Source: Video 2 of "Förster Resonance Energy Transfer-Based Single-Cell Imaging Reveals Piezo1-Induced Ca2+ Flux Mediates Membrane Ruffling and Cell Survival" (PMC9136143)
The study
The authors use fluorescent sensors and live imaging of single cultured cells to study Piezo1, a mechanically gated cation channel that lets calcium through. They open it with a chemical agonist, Yoda1, and look at calcium, signalling and cell behaviour.

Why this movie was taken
It is the Yoda1 condition in a set of seven movies that also includes a vehicle control, Piezo1 knockdown, media without or with calcium, and dominant-negative Rac1 or RhoA. MCF-7 human breast cancer cells express GFP-tagged cortactin, an actin-associated protein used to follow activity of the cell membrane and its edge. Grey level is GFP-cortactin fluorescence (brighter means more signal). Cells are in CO2-independent medium at 37°C and receive 1 µM Yoda1; the label "+ Yoda1" is printed in the later part, but the time of addition is not stated in the text. Single panel, fluorescence microscope. The printed clock runs from 00:00:00 to 00:31:00, read as h:min:s (about 30 s per distinct frame, inferred). No scale bar is visible in the frames seen.

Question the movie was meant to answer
Does the cell membrane or the cortactin signal behave differently after Yoda1 is added, and if so, when and where?

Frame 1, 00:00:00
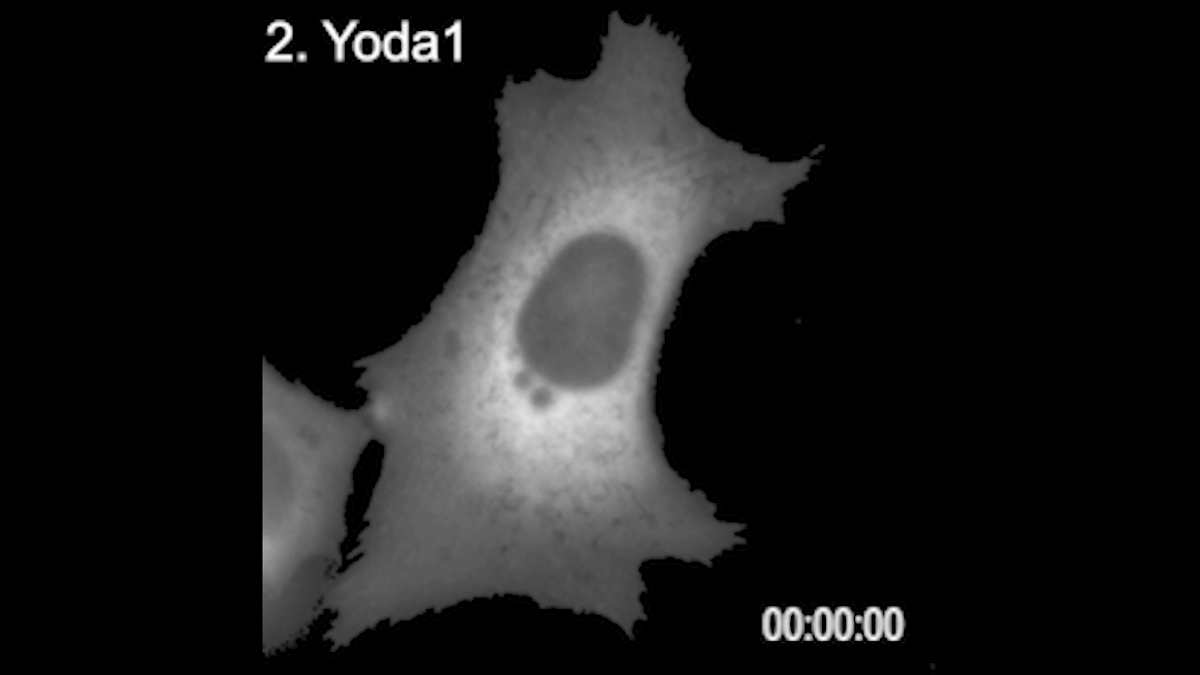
This MCF-7 cell is spread and adherent, and its cortactin is mostly in the cytoplasmic pool rather than committed to the edge. GFP-cortactin is brightest around the nucleus, where the cell is also thickest, and dims smoothly into the thin lamella without a continuous rim. The nucleus largely excludes it, as do two round bodies beside it, probably vacuoles or lipid droplets, and small dark specks that are likely organelles.

The outline suggests a cell under tension: smooth concave edges span between jagged corners that are probably anchored to the substrate, with short spikes that could be small protrusions or retraction remnants. The cell also touches a neighbour, with a small brighter spot at the contact, perhaps local actin or just overlap.

In other cells, cortactin binds Arp2/3 and branched actin, and moves to the periphery when Rac1 drives lamellipodia and ruffles. Piezo1 normally opens under membrane tension and admits calcium; Yoda1 favours opening without added force. The experiment asks whether that opening is enough to remodel the edge, which should show as cortactin gathering there, ruffling, spreading or retraction. With no "+ Yoda1" label yet, I take this as baseline; one frame cannot show how active the edge already is.

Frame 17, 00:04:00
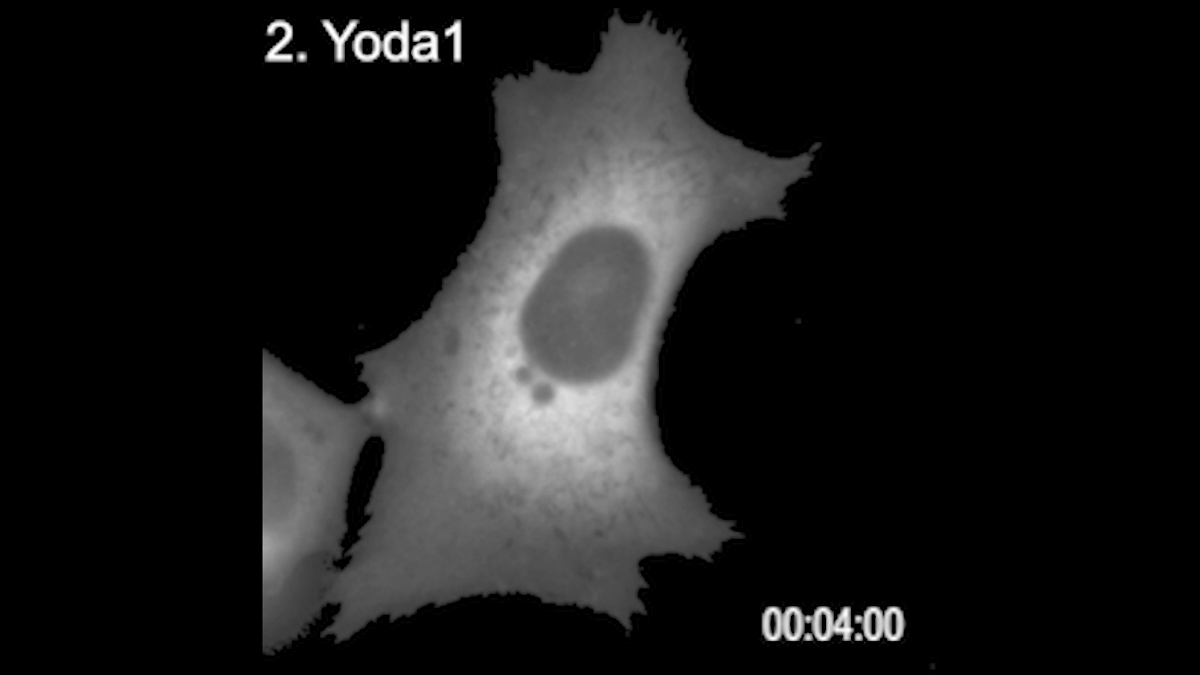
The cell stays quiet for these four minutes. It keeps its shape, and cortactin neither gathers into a rim nor forms ruffles, so there is little sign of Rac1-type branched-actin assembly at the edge. The same concave margins, corners and most spikes persist, which supports a balance between cortical tension and anchored corners and makes the spikes look more like stable adhesion sites or retraction remnants than active protrusions.

The one local change is at the upper corner on the neighbour's side, which creeps slightly outward without cortactin enrichment, probably slow basal protrusion. The small dark organelles rearrange around the nucleus, so the cytoplasm is active even though the edge is quiet. The cell and its neighbour also shift slightly together, more likely stage drift than migration. The bright spot at their contact persists, but local actin and overlap remain equally possible.

With no "+ Yoda1" label yet, this gives the resting edge activity against which a Piezo1 response can be judged.

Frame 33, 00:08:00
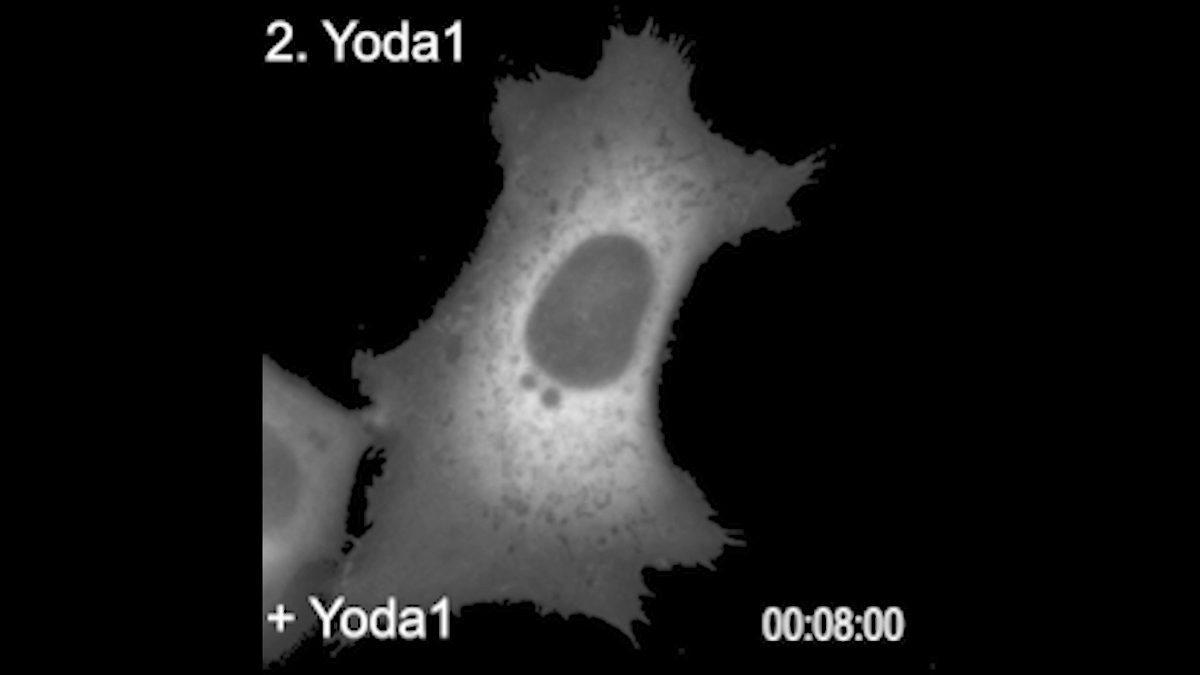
The edge begins to respond after Yoda1, with a delay from the printed label. The label appears at 00:05:00, yet the cell keeps its resting outline through 00:07:00. By 00:08:00 fine projections fringe the corners, formerly smooth sides roughen, the corner above the neighbour contact broadens, and small fingers enter the narrowing gap between the cells. Edge turnover has about doubled, almost all of it protrusion, at many sites including some spikes I had taken as inactive.

In other cells Yoda1 raises calcium within seconds to a minute or so, so the lag could reflect steps downstream of calcium, such as Rac1 and Arp2/3 activation, or slow drug mixing. But cell and neighbour jump together at 00:07:30, just before the response, so handling at that moment, or later arrival of the drug than the label implies, cannot be excluded. Cortactin shows only faint streaks near the contacts and no continuous rim, so any recruitment is just beginning.

The small dark organelles look rounder and more distinct from the moment of that jump, which a focus shift explains, so they are poor evidence of mitochondrial rounding. Focus would not explain the new fingers.

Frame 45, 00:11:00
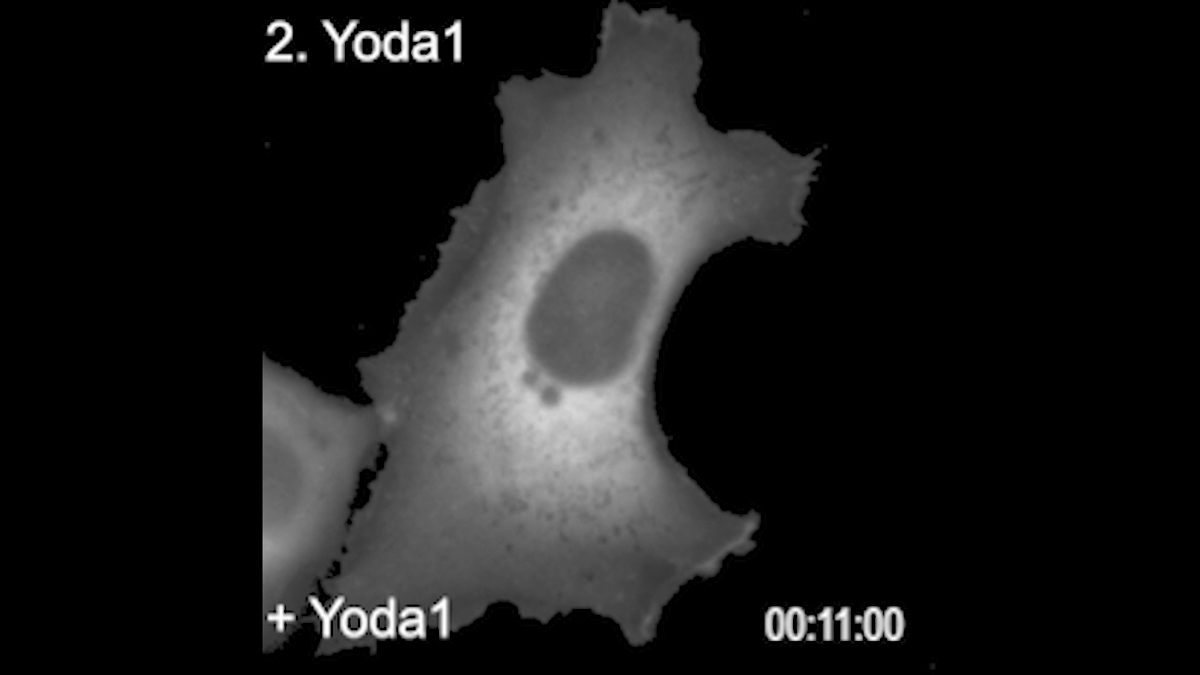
The cell has switched from spiky fringes to broad, cortactin-rich lamellipodia and ruffles, the strongest response to Yoda1 so far. At the corner below the nucleus, a rounded sheet swells from the flank within 30 s, then pulls back by 00:10:00 as cortactin lines form just inside its margin, probably where the membrane folds into a ruffle. Protrusion meanwhile shifts around the tip and fills the notch beyond it, where cortactin forms its brightest rim at 00:10:30 before breaking into clumps.

The arm above the nucleus also broadens, ruffles, partly retracts and protrudes again. The top lobe lengthens with a faint rim, and a thin sheet spreads along the neighbour-side flank. The taut concave side stays bare, so activity is local although the drug is bath-applied. Rac1–Arp2/3 assembly limited by tension or adhesion would fit, but neither is measured here.

Protrusion exceeds withdrawal about two to one, and the cell's spread area is now some 11% above rest. The sheets therefore win new ground and do not merely reshuffle the outline.

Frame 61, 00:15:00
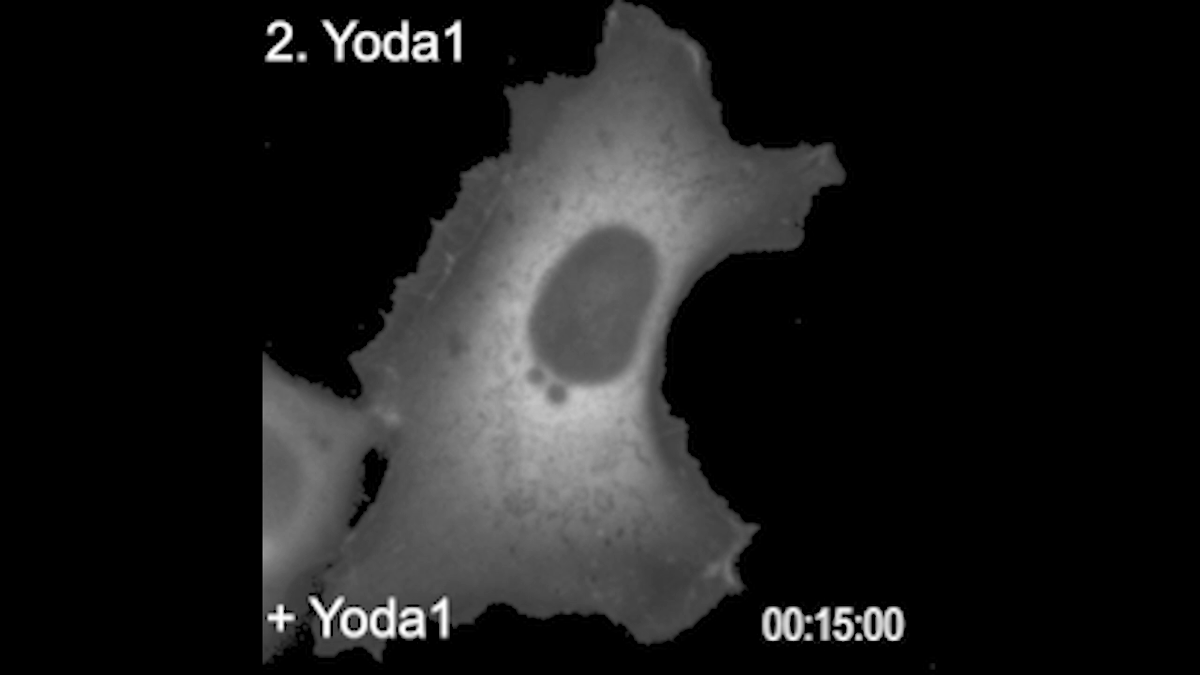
The cell keeps spreading through repeated local cycles: a thin sheet protrudes, cortactin gathers at or just behind its margin, then the sheet folds or retracts while another forms nearby. At the corner below the nucleus, the bright rim fades as a rounded lamellipodium bulges from the upper flank by 00:12:00. That sheet partly collapses by 00:13:00, leaving cortactin streaks inside; the tip then rounds out, gains a rim at 00:14:00, and crumples into bright folds by 00:15:00. Cortactin therefore probably marks short-lived branched actin, especially in ruffles, rather than a stable rim.

The arm above the nucleus extends, the top lobe broadens with a cortactin crescent, and the neighbour-side sheet widens with lines behind its edge. The lower gap between the cells closes, by contact or overlap. Spread area reaches about 19% above rest while the signal over the cell centre dims by roughly a tenth without loss from the whole cell, which fits flattening, or cortactin moving outward.

A small sheet now enters the lower concave side, bare earlier, so any restraint by tension or adhesion is not fixed. Sustained Piezo1–Rac1 signalling could drive these cycles, but neither is measured here.

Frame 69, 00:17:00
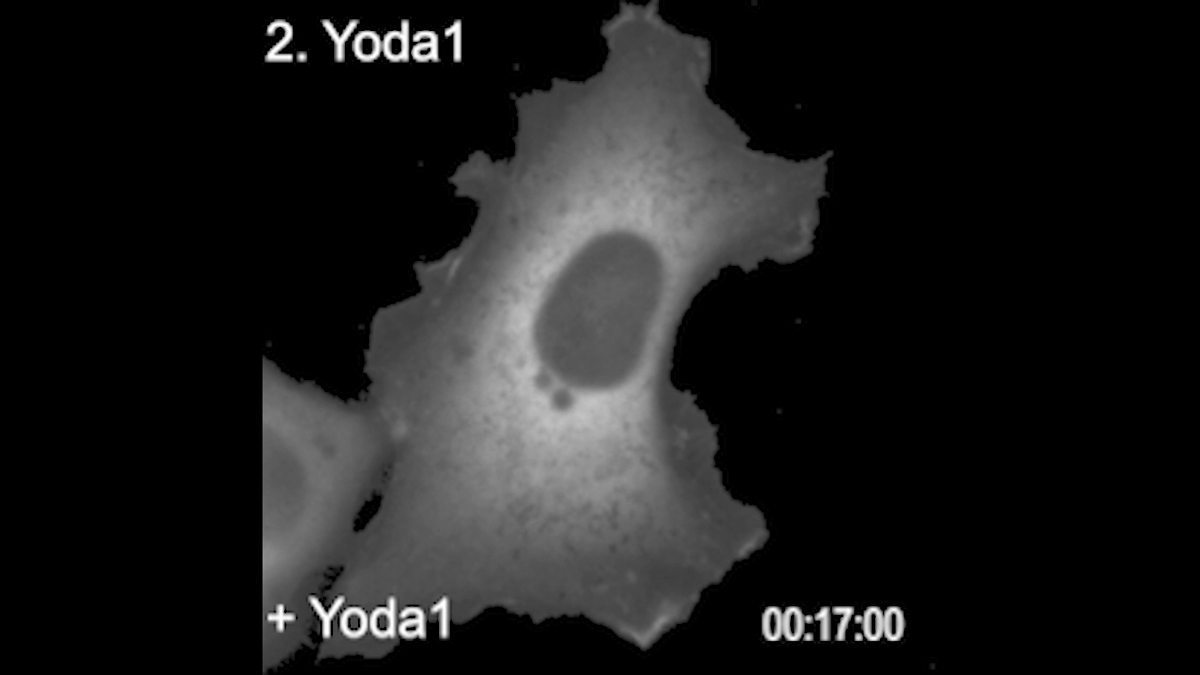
The cell now pairs protrusion with withdrawal along the same margin, in near-equal amounts, so spread area levels off about 20% above rest. The continuous sheet on the neighbour-side flank breaks up: its upper part pulls back, mostly between 00:16:30 and 00:17:00, leaving a necked lobe and a pointed remnant with a cortactin line, while the part just above the neighbour contact swells into a broad lamellipodium. The remnants are probably still adhered where the membrane between them has let go, through contraction or loss of branched actin.

On the lower concave side, in the sheet that had begun to protrude by 00:15:00, cortactin appears as spots at 00:15:30, peaks as a patch inside the margin at 00:16:00, then fades while the sheet keeps widening. A cortactin burst therefore need not herald withdrawal; a small ruffle on the sheet's upper surface, or a brief burst of branched actin, would fit. The concave margin beside the nucleus remains bare.

Below the nucleus, the folds give way to a bright rim at the lowest tip and another at the upper tip. Edge activity is thus still strong, but moves from site to site.

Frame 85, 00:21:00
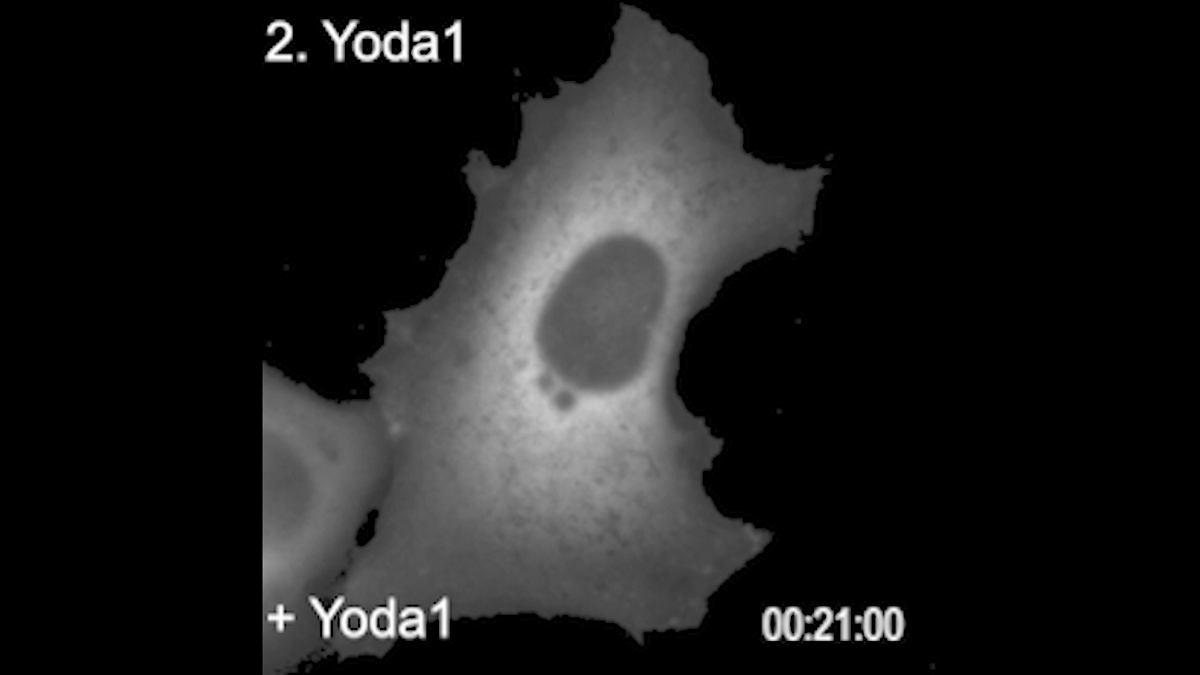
The cell's edge activity is declining from its peak, with retraction outpacing protrusion until about 00:20:30. Cortactin-rich sheets still turn over at first: the lobe above the neighbour contact gains a rim by 00:17:30 and folds back by 00:18:00, while a ruffle flares at the corner below the nucleus and the lower concave sheet gains a rim that lasts to about 00:19:00. Later rims are fainter, and by 00:21:00 almost none remain. Sheets have withdrawn between pointed corners, probably because contraction pulls in membrane between surviving adhesions once branched actin stops opposing it.

The cell does not return to its resting outline, though. It gives up only a small part of its gain, staying about 16% larger than at rest, and its edge still turns over more than twice as fast. At 00:21:00 the lower concave sheet is already pushing out again.

Fading calcium or Rac1 signalling, or a rise in RhoA-driven contractility, could explain the decline; so could a lull between cycles. Neither the signals nor the force is measured here.

The nucleus acquires a small notch facing the taut concave margin from about 00:19:00, perhaps from local cytoskeletal force, though a focus change could expose an existing fold.

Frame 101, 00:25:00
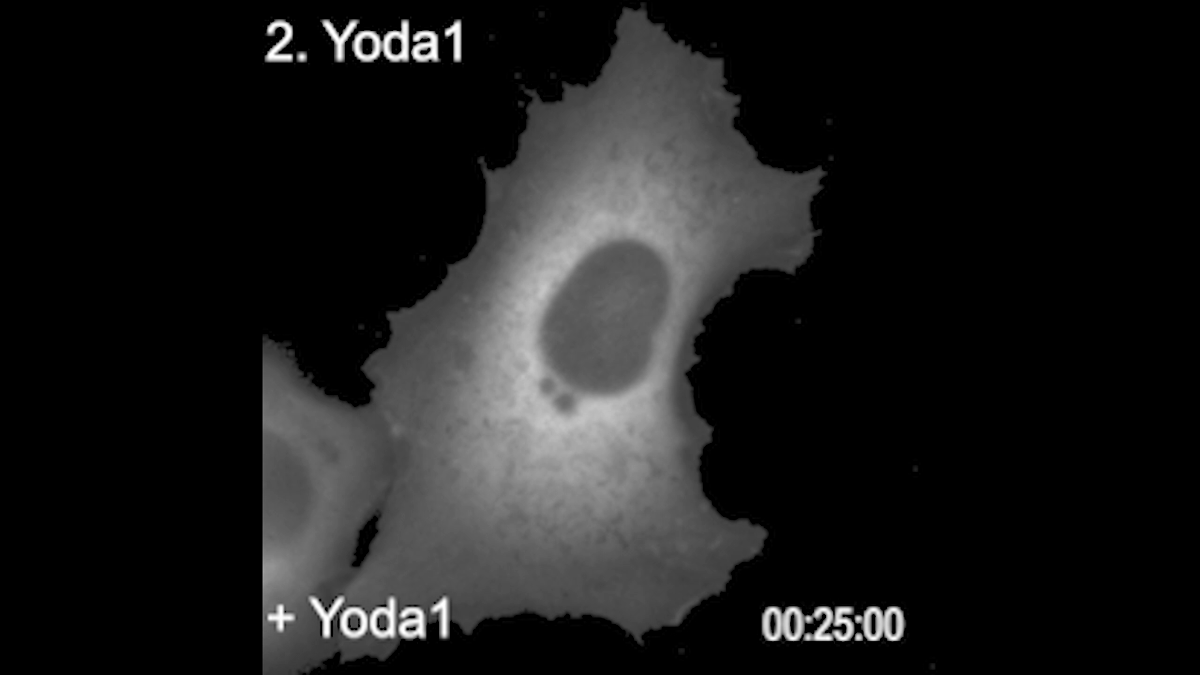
The cell keeps cycling its edge in smaller, briefer bursts, with protrusion and withdrawal now nearly balanced and spread area almost constant. The lower concave sheet re-expands by 00:21:30 and folds into a sharp cortactin line just inside its margin at 00:22:00, which fades by 00:23:00 as the edge turns jagged. Rims remain fainter and shorter than at the peak.

Activity then shifts again. The top lobe's outer flank caves in by 00:23:00 and refills by 00:25:00, the arm widens with faint cortactin streaks, and the corner below the nucleus rounds out with a short rim. The taut margin beside the nucleus now creeps outward as a thin, serrated fringe with little cortactin, so it is slower to protrude, not permanently blocked.

Elsewhere, a neighbour-side lobe collapses to a spike, and the small opening between the cells persists. The neighbour's upper margin advances and roughens, so edge activity is not unique to this cell.

Residual Rac1–Arp2/3 signalling working against contraction would probably fit. The nuclear notch softens, suggesting a reversible or focus-dependent indentation.

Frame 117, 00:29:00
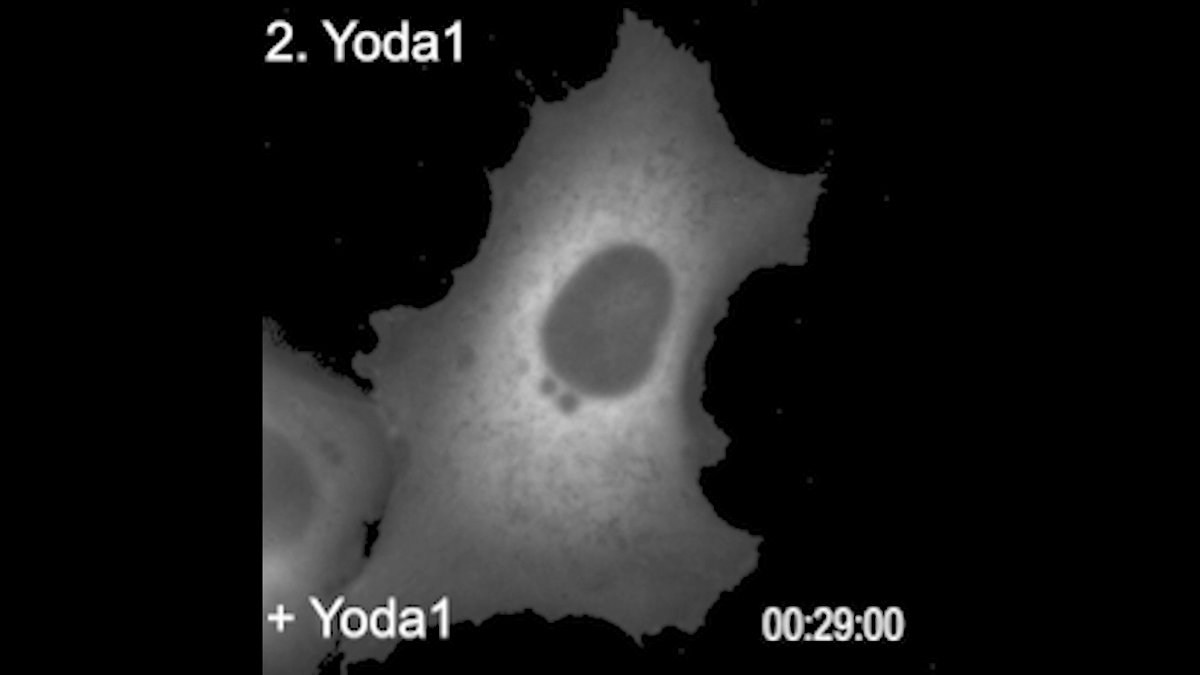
The concave side just below the nucleus repeats its protrusion-and-ruffle cycle, at the same place that carried the cortactin patch at 00:16:00 and the line at 00:22:00. A thin lobe bulges there by 00:25:30. By 00:26:00 it folds back into a bright cortactin streak, which largely disperses by 00:27:00. A pointed protrusion then regrows and broadens by 00:29:00. This stretch of edge therefore seems to be a recurrent site of branched-actin bursts, perhaps because adhesions or signalling persist there. The taut margin beside the nucleus behaves differently: its fringe widens slowly and stays poor in cortactin.

Elsewhere, the top lobe's outer flank has a faint rim at 00:25:30–00:26:00, then withdraws into a smooth concave edge. Cortactin lines the arm's upper margin and the corner below the nucleus at 00:27:00–00:27:30, then fades. The lobe above the neighbour contact keeps advancing, and the gap between the cells narrows again.

Few rims remain by 00:29:00, but another lull is as likely as shutdown. Residual Rac1 signalling against local contraction remains plausible, though unmeasured.

